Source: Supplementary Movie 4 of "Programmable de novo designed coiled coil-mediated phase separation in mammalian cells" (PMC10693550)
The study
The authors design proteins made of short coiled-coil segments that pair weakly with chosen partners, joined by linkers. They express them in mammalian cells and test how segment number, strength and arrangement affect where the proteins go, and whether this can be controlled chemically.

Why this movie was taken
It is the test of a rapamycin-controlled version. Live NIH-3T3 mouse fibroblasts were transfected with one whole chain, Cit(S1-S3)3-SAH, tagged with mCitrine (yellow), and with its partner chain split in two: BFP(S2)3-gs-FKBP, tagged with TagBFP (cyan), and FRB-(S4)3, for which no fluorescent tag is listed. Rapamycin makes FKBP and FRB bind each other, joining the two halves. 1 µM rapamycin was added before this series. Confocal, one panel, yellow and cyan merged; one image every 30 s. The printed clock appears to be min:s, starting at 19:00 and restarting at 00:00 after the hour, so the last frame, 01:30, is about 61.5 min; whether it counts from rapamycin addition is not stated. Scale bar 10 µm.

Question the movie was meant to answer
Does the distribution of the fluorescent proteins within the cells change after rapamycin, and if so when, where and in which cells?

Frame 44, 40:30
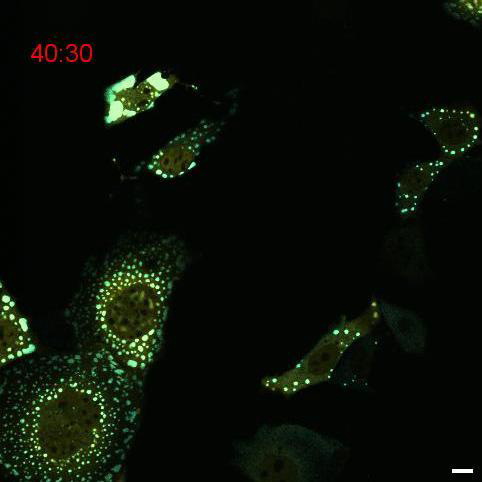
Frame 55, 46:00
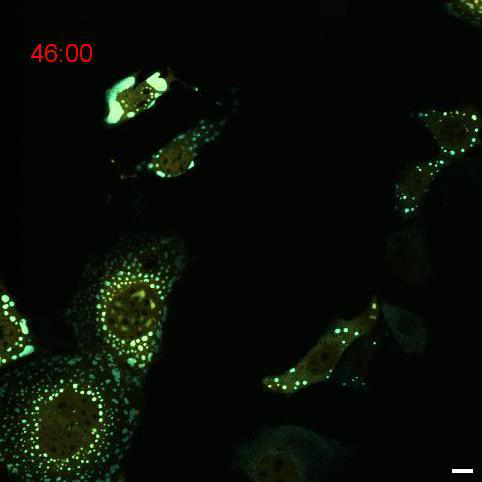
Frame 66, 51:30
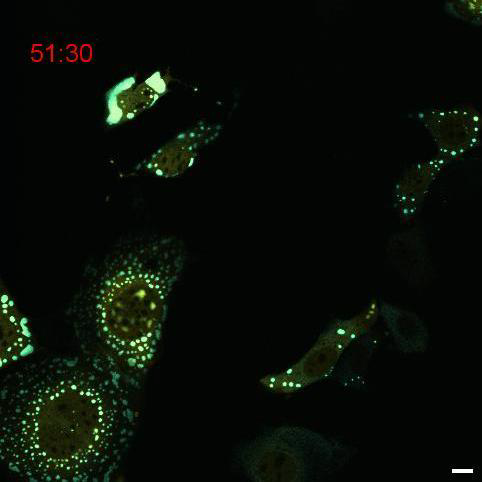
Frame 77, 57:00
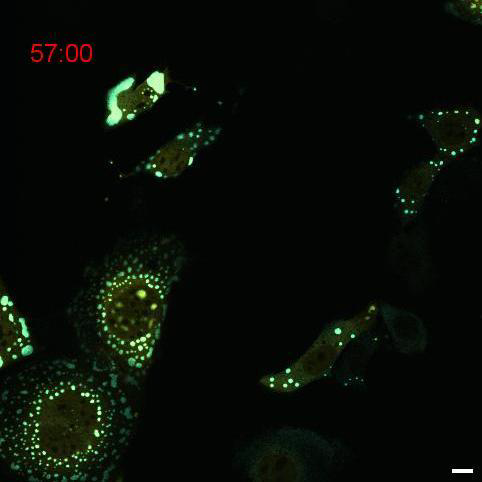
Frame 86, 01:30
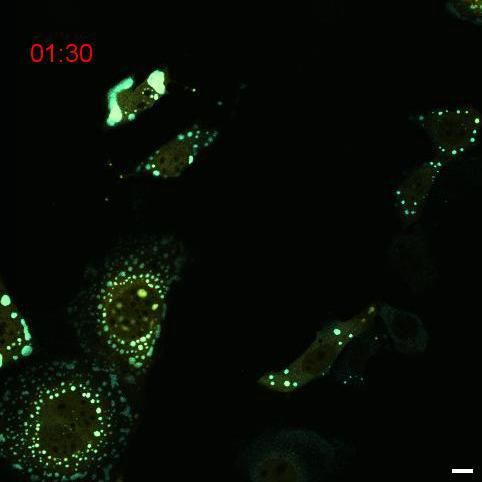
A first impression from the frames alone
Late, mCitrine-rich bodies form in place in one apparent nucleus. Seen: faint patches appear about 37:00, some 15 min after cytoplasmic onset. They keep their positions between nucleolus-like voids, brighten, and the largest becomes nearly round by 57:00; their TagBFP signal stays low. Inference: scarce TagBFP half in the nucleus could allow slow condensation of different stoichiometry, shaped by chromatin and nucleoli. Weak TagBFP could also reflect the suspected depth offset between channels, with bodies lying above the nucleus.

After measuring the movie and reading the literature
Designer protein droplets probably also form inside one nucleus
In one of seven cells examined, about ten minutes after rapamycin-triggered droplets filled the cytoplasm, a second set appeared within what looks like the nucleus, and the largest merged, grew and rounded up while holding relatively less of the blue-tagged partner.

This rests on one clear nucleus of seven examined, and the decisive tests (z-stack, lamin and DNA labels, altered localisation of each half) cannot be run on this movie.

The designed proteins condense when rapamycin joins the two halves of one partner. The paper reports onset after about 20 minutes and, in the passages and figures opened, says nothing about the nucleus. In one fibroblast a later set of bodies appears within the nuclear outline.

That observation holds. Six fixed positions rise above baseline contrast between 34:00 and 38:30 and a seventh at 48:30; cytoplasmic grains are visible by 24:30. Only two of the seven more than double in absolute mCitrine, and one is flat. The largest gains nearly fourfold in mCitrine and tenfold in TagBFP, barely moves, and goes from a strip to nearly round by 48:00. It begins as strips flanking a dark void, which merge and retract. Bodies have TagBFP/mCitrine 0.72-0.79 against 1.00-1.05 around the nucleus, with overlapping ranges, so TagBFP is relatively lower rather than absent.

The main doubt is depth. Focus climbs, and droplets lying over the nucleus could drift into view and look yellower. The map of dark voids is kept through onset (r about 0.7 against rotated maxima near 0.3), which favours the same nuclear section; later the match falls to chance. Droplets encircling the nucleus show no sideways colour gradient, though height was not testable. I put intranuclear location at about 75%.

The mechanism is not shown. The nucleus starts with about 37% of cytoplasmic mCitrine but 20% of TagBFP, and controls also show TagBFP-poor nuclei, so a scarce half could delay condensation. Against this, other TagBFP-poor nuclei form nothing, and body colour does not scale simply with the starting pool. Chromatin resistance or slow entry of the untagged FRB half would serve as well. Shaping by chromatin is suggested by the one void-hugging body, but void avoidance overall was not significant.

One further cell is ambiguous, five nuclei lack comparable bodies, and none of four other movies is a matched test.

The nearest paper opened, PMC12254321, already shows engineered condensates in nuclei excluded by chromatin. What remains is the delay and lower partner share relative to cytoplasmic droplets of the same cell: a modest, unreported detail seen once.

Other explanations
1. Cytoplasmic droplets above, or in folds of, the nucleus brought in by rising focus (about 20%). For: flat cell's edge loses R 48 to 7.5 with B/R 0.43 to 1.11, its nucleus widens in section, this nucleus's notch fills; a channel depth offset could make higher objects yellower. Right-edge streaks may be folds. Against: void map kept through onset; strips bend round a void; droplets all round the nucleus show no colour gradient (1.01-1.08). That last test covers sideways variation only, not height.
2. Bleaching, saturation or display scaling (under 3%). At most 0.33% of pixels reach 250; colour is compared within a frame.
3. Client staining of a pre-existing nuclear body (about 3%). No bright precursor before frame 30, but no marker.
4. For the delay: chromatin resistance, slow entry of rapamycin or the untagged FRB half, or lower total nuclear concentration. Not separable from low TagBFP supply.

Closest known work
PMC12254321 (opened at keywords; nearest): light-induced engineered condensates in nuclei are generally excluded by chromatin and their size falls with local chromatin density. Same: induced synthetic droplets in the nucleus. Different: nuclear-localised core, U2OS, IDR-driven; the passages read make no comparison with cytoplasmic droplets. Left as new: the delay and lower partner share relative to cytoplasmic droplets of the same cell, seen in 1 cell.
PMC10693550 (source; opened at keywords): cytoplasmic onset only.
PMC8613291 (search abstract only): chromatin slows nucleolar coalescence.
PMC11574006 (abstract only): chromatin deformation makes nuclear condensates deform and coalesce.
PMC13293865 (abstract only): designed RNA condensates in nucleus and cytoplasm.
Five queries were run, so absence in print is weakly tested.

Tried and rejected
Focus drift as sole cause: drift is real, but the void map persists through onset. Sideways channel offset as colour cause: no angular trend. Void avoidance as a statistical claim: failed, dropped. Mass balance to test import: nuclear-ellipse mean R 33-36 at frames 15-50, B 5.4 to 9.7 between frames 29 and 43 then 7.5-9; uninterpretable with focus drift and edge droplets. Top bright cell as a replicate: ambiguous. Claim that all seven spots grow: narrowed, two more than double and one is flat.

